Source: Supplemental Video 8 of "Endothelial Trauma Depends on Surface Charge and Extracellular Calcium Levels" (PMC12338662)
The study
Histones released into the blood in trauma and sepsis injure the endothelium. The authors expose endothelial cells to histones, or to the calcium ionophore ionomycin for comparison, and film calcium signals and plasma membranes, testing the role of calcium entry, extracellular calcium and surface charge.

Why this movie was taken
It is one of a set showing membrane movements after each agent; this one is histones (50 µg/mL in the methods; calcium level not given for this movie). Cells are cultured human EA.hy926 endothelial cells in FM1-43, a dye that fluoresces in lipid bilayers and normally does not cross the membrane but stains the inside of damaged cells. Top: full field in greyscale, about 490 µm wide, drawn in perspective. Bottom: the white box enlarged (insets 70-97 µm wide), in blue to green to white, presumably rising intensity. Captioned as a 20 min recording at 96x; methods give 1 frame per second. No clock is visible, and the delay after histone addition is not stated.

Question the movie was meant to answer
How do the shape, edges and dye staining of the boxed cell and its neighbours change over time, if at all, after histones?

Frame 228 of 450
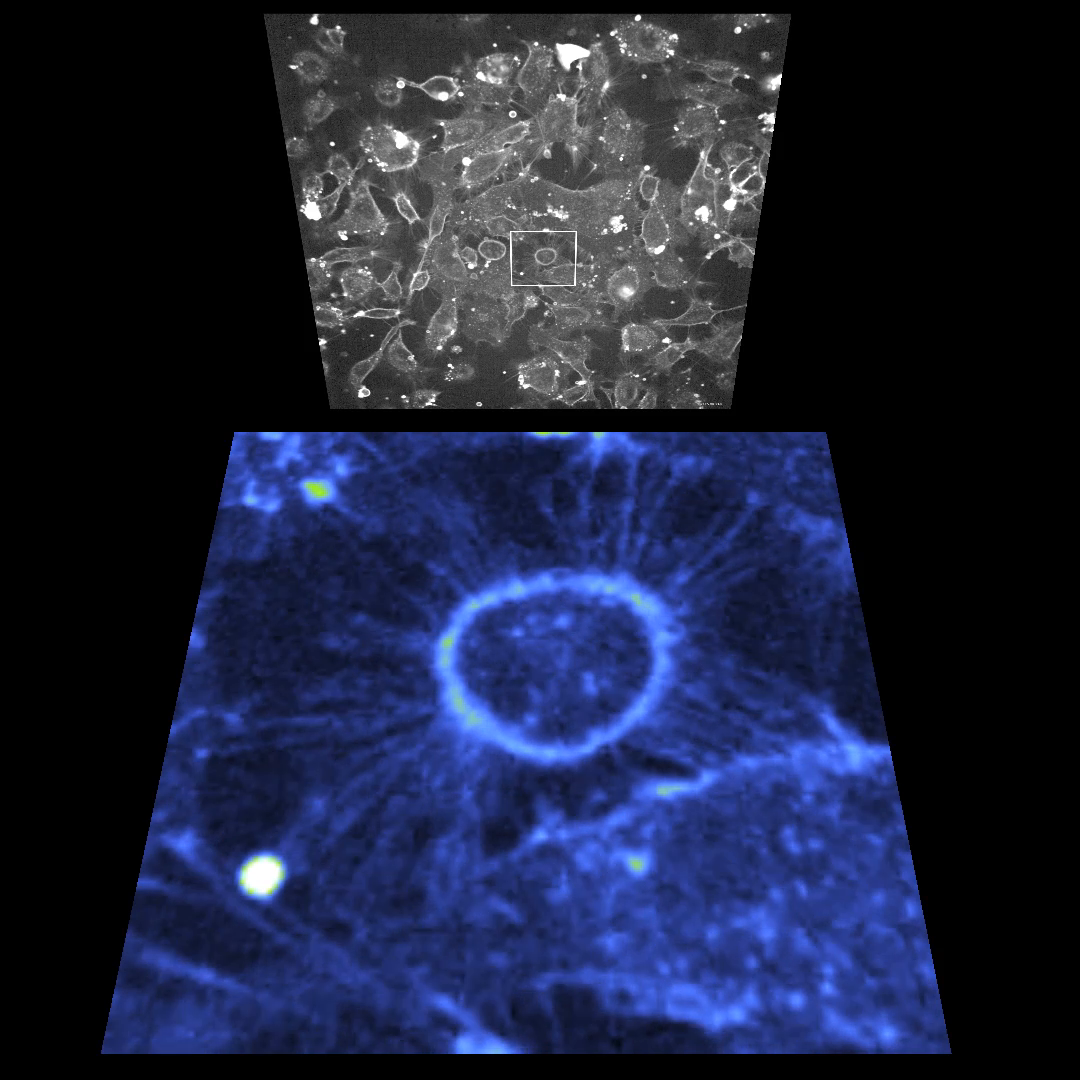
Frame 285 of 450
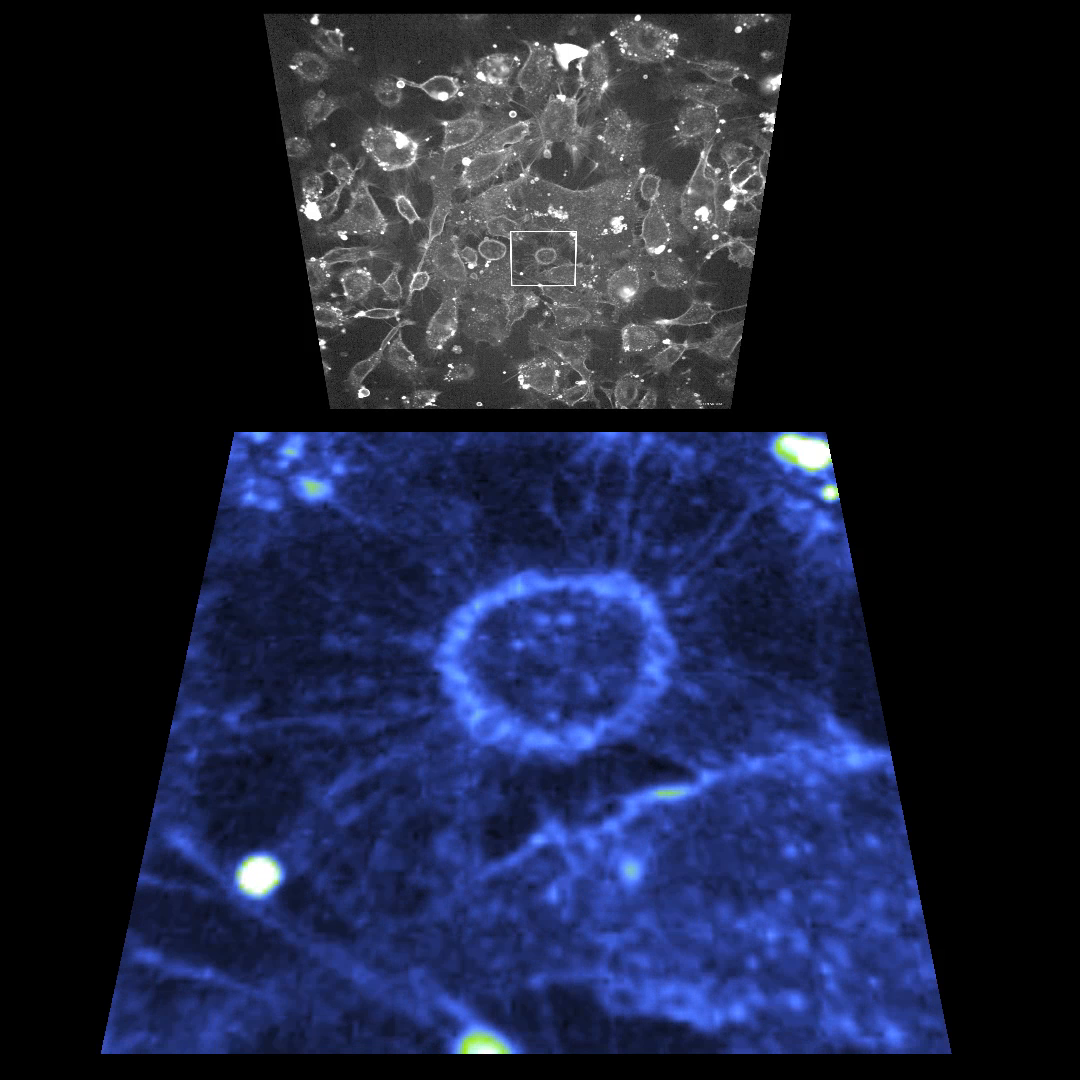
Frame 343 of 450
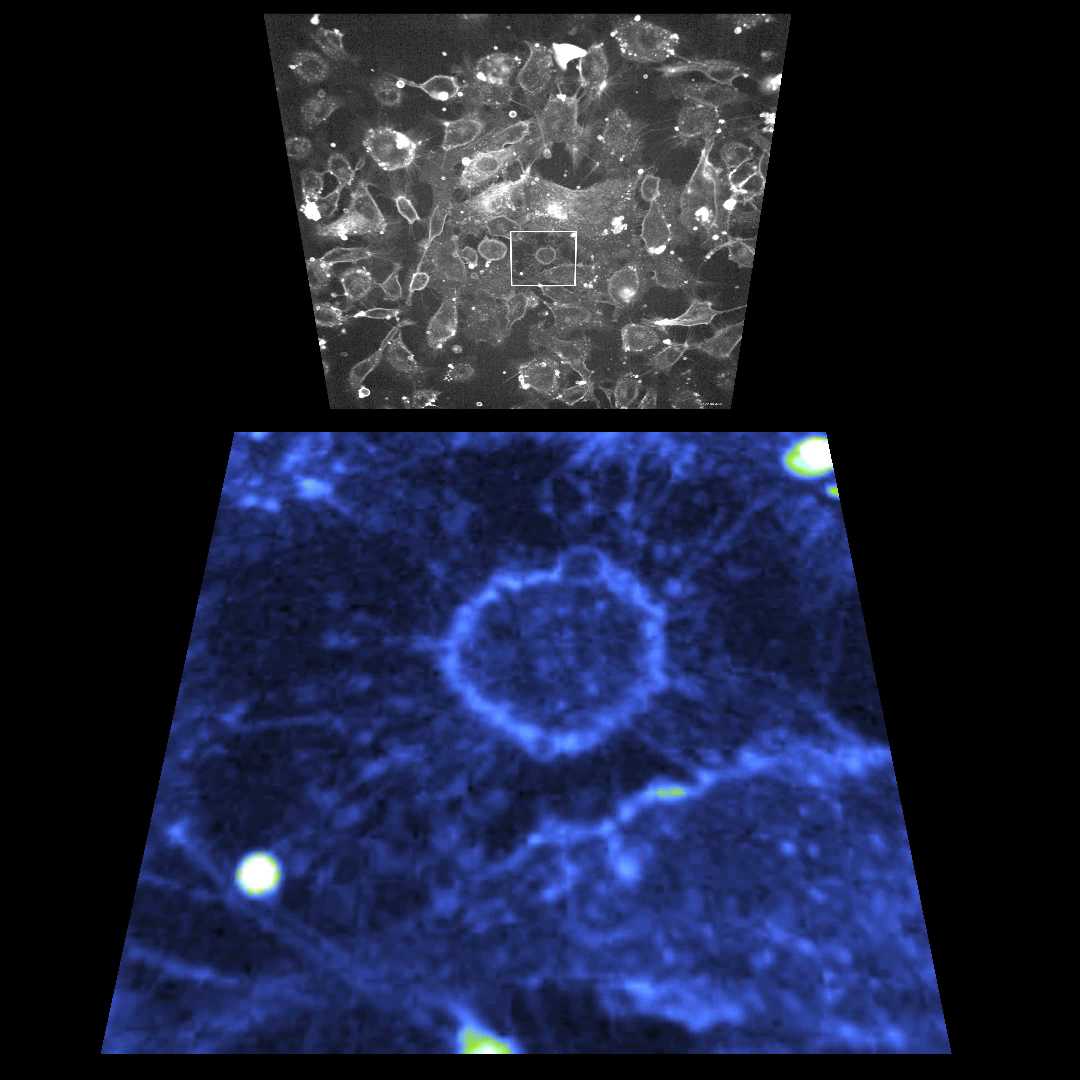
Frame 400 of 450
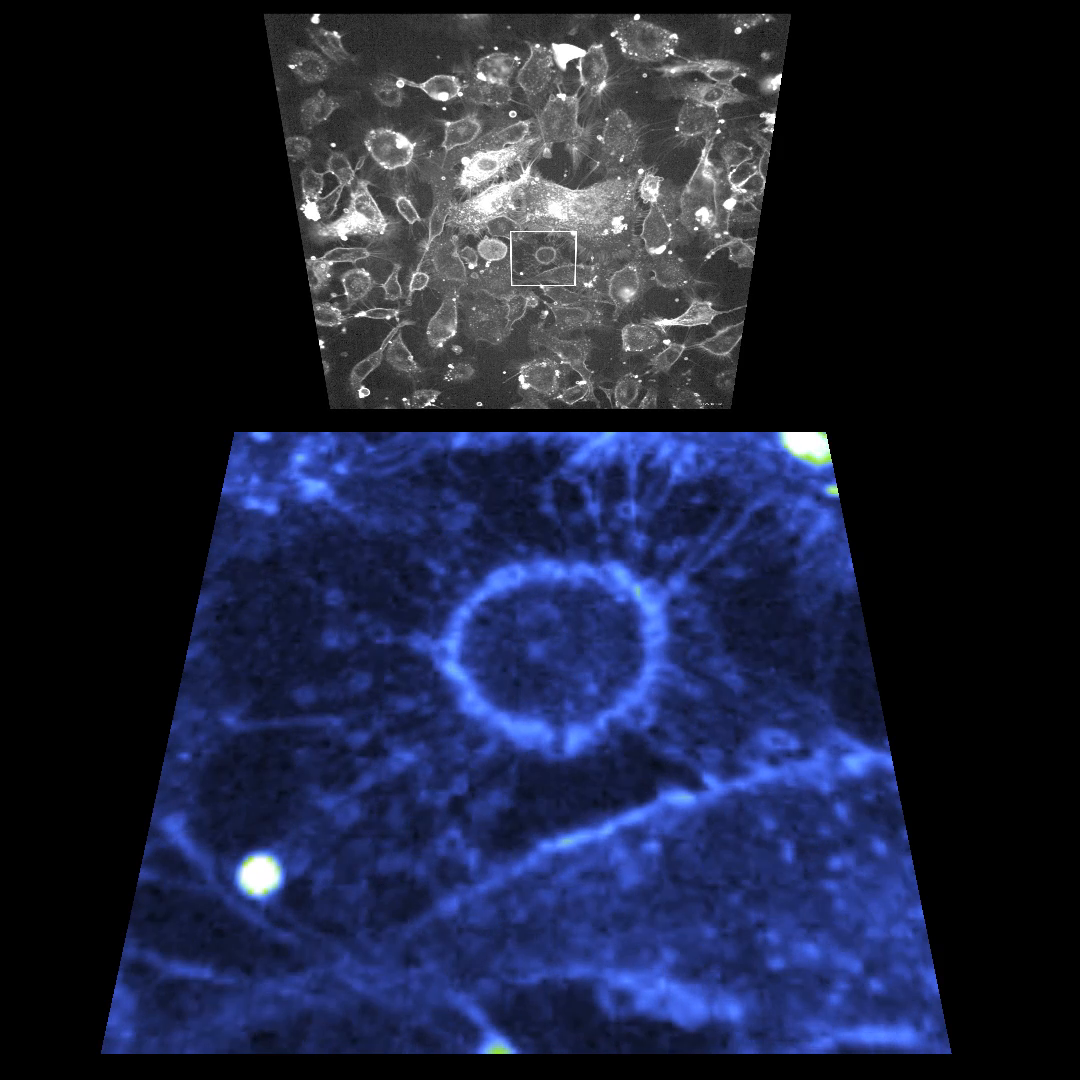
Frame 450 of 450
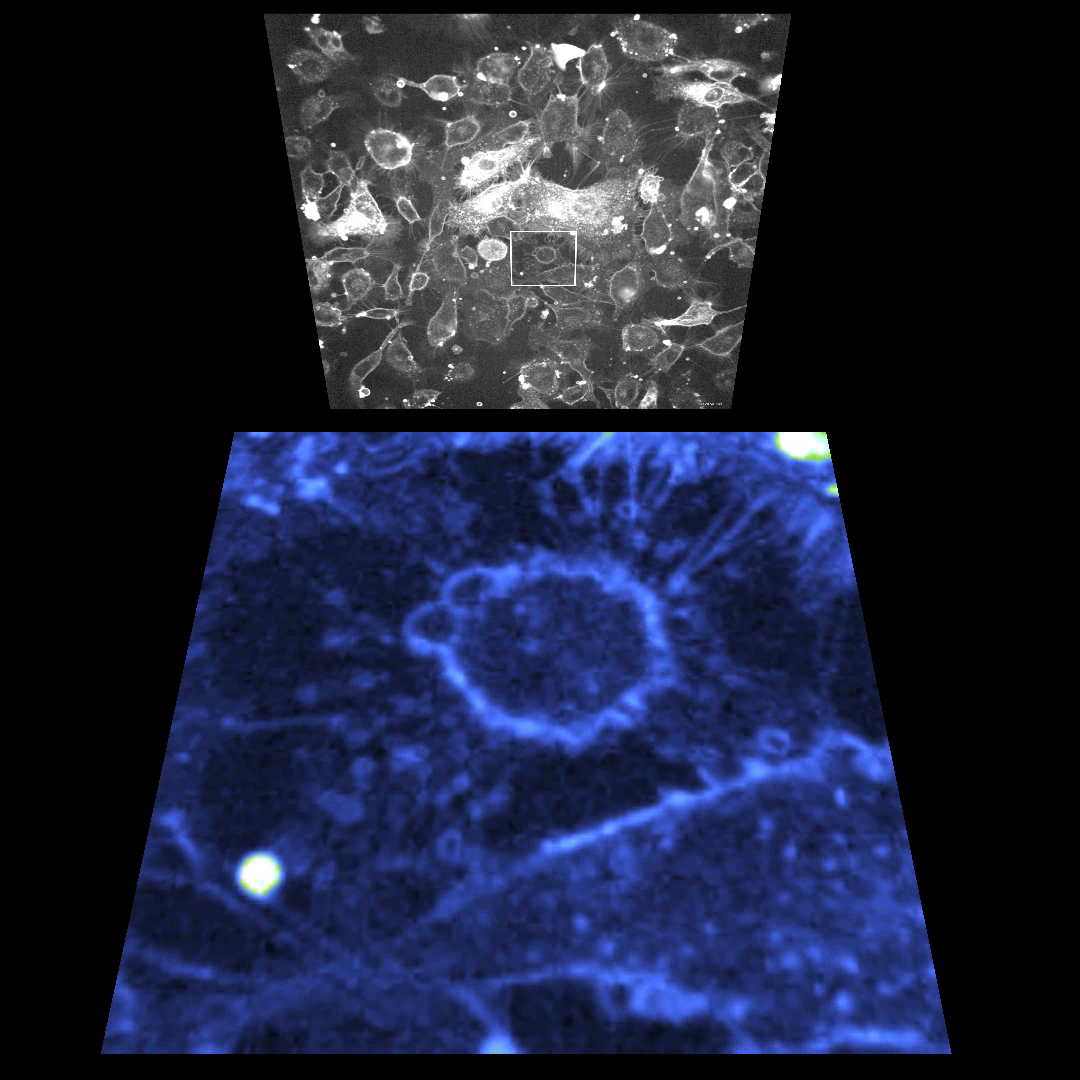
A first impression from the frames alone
Rounding and dye entry are uncoupled: the most retracted cell stays dim while spread cells flood. Seen: the boxed cell loses its corners, rounds and blebs, yet its interior and bleb lumens stay dim to FM1-43 through the last frame. Several cells that never rounded brighten internally from about frame 300 onward. A small rounded cell beside the box also fills, so rounding neither ensures nor prevents flooding. Known: FM1-43 floods internal membranes when the plasma membrane is breached. Inference: histones may trigger two separate responses, a contractile or de-adhesive one and a permeabilising one, with cells differing in which dominates. Retraction might even protect a cell by reducing exposed surface or by shedding membrane. With one cell followed closely, this is only a hypothesis.

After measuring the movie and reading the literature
Cells that shrink from histones often stay sealed
In one field of blood-vessel lining cells given histones, 11 of 16 cells that pulled in kept a membrane dye out to the end of the recordings while 12 of 32 cells that pulled in less filled with it, so shrinking was neither needed for leakage nor a reliable sign of it, though why is untested.

Histones are toxic to endothelium partly because they breach its membrane, and one might expect a cell that rounds up to be on its way to rupture. Mechanism cannot be settled here: there is no nuclear dye, vehicle movie, contractility inhibitor or independent field. What can be asked is whether the two events go together, and in this field they often do not.

The boxed cell pulls in to about 39% of its starting area, leaves retraction fibres and later blebs, yet its interior never gains FM1-43; its outer cytoplasm and brightest pixels stay flat or fall. Spread cells nearby brighten two- to three-fold from about frame 340. A small neighbour, round from the first frame, fills completely, which shows that the same measurement in the same plane detects flooding in a round cell.

Among 48 outlined cells, 16 lost more than a quarter of their area before any counted cell reached flooding onset. Of these, 2 flooded by the end of this movie against 8 of 32 others, and 5 against 12 by the end of Video 7, which continues the same field. The numbers are too small to prove independence: the odds ratio is 0.76 with an interval of roughly 0.2 to 2.7. Several measures lean towards less flooding in retracted cells, including 1 of 8 most retracted cells against 16 of 40, and a circularity correlation from coarse outlines. In the other direction, five retracted cells flooded later and another was starting to rise, so delay remains a rival. For some spread cells, lack of retraction was judged by eye rather than measured. Small or transient pores and calcium entry are invisible here.

The supported claim is therefore narrow: in these cells, retraction and FM1-43 flooding each occur without the other. Two separate pathways, or one process with varied thresholds, would both fit.

The source paper half contains this. Figure 4B presents this very cell as its example of rounding, apart from a cell that blebs and takes up dye, and its 60-minute panel shows it still dim beside flooded cells. The text reports a mosaic response and dye entry in 34% of cells, near the 35% counted here with a different baseline, but I found no comparison of shape with dye cell by cell. Elsewhere the same split is documented for pneumolysin in astrocytes, where retracting cells exclude propidium iodide, and histones can weaken brain endothelial barriers without propidium iodide uptake. This is a sound observation and a new case of a known kind, of modest interest. The next step is to track area and an impermeant nuclear dye in many fields, with vehicle and contractility controls.

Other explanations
1. Delay: retracted cells flood later. For: 5 of 16 did by the end of Video 7, and '75_435' was starting to rise. Against: 11 of 16 remained below 2-fold. About 35% as the account for many cells; cannot be excluded beyond the recording.
2. Retraction protects. For: 1/8 against 16/40; 0/8 against 13/40 at 3-fold; rho 0.26; circularity rho -0.43. Against: p=0.23, 0.09 and 0.08, no effect at the 0.75 cut-off, and the circularity result rests on coarse polygons. About 15-20%.
3. The boxed cell is permeable but hidden by nucleus, focus or display. Against: no rise in outer cytoplasm or brightest pixels, sharp rim, neighbour fills in the same plane. For: some bleb lumens read slightly above the interior, perhaps blur from their rims. About 5% for FM1-43-scale permeability. Small or resealed pores and calcium entry are untested.
4. Retraction is partly ordinary motility or imaging stress. No vehicle video is supplied; Figure 2B buffer panels look steady and electron micrographs show retraction after histones. About 15% for part of it.

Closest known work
Nearest, PMC3210454 (opened, passages): in astrocytes given pneumolysin, live imaging with propidium iodide separates a permeabilised population from a non-permeabilised one that retracts; retracted cells are not stained. Same: retraction without dye entry beside permeabilised cells. Differs: bacterial pore-former, astrocytes, nuclear dye, actin and pore-mutant tests. What is left as new: the same split for histones in endothelial cells, and a cell-by-cell count that includes flooding without retraction, in one field.
PMC7510151 (opened, passages): histones lower brain endothelial barrier resistance without propidium iodide uptake. Differs: population assay, junctions rather than rounding.
PMC12338662 (source, opened): pictures both outcomes, does not cross-tabulate them.
PMC7461478 (abstract only): histone H4 permeabilises neutrophils; no shape comparison seen.

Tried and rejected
- Dim because nuclear or out of focus: not supported by outer-cytoplasm and brightest-pixel measures, with the flooding neighbour as positive control.
- Rounding protects: none of the cut-offs or dye thresholds reached p<0.05 (lowest 0.09); with simulated 12% outline error rho stayed positive (0.07-0.36), so a weak effect remains possible.
- Rounder cells flood less (rho -0.43, p=0.002): not relied on, because circularity came from coarse hand polygons and was one of several tests; it speaks against strict independence.
- Videos 7 and 9 as replicates: rejected, same field.
- Literature searches: no title or opening showed a cross-tabulation of rounding and permeabilisation after histones; open-access titles and abstracts only.

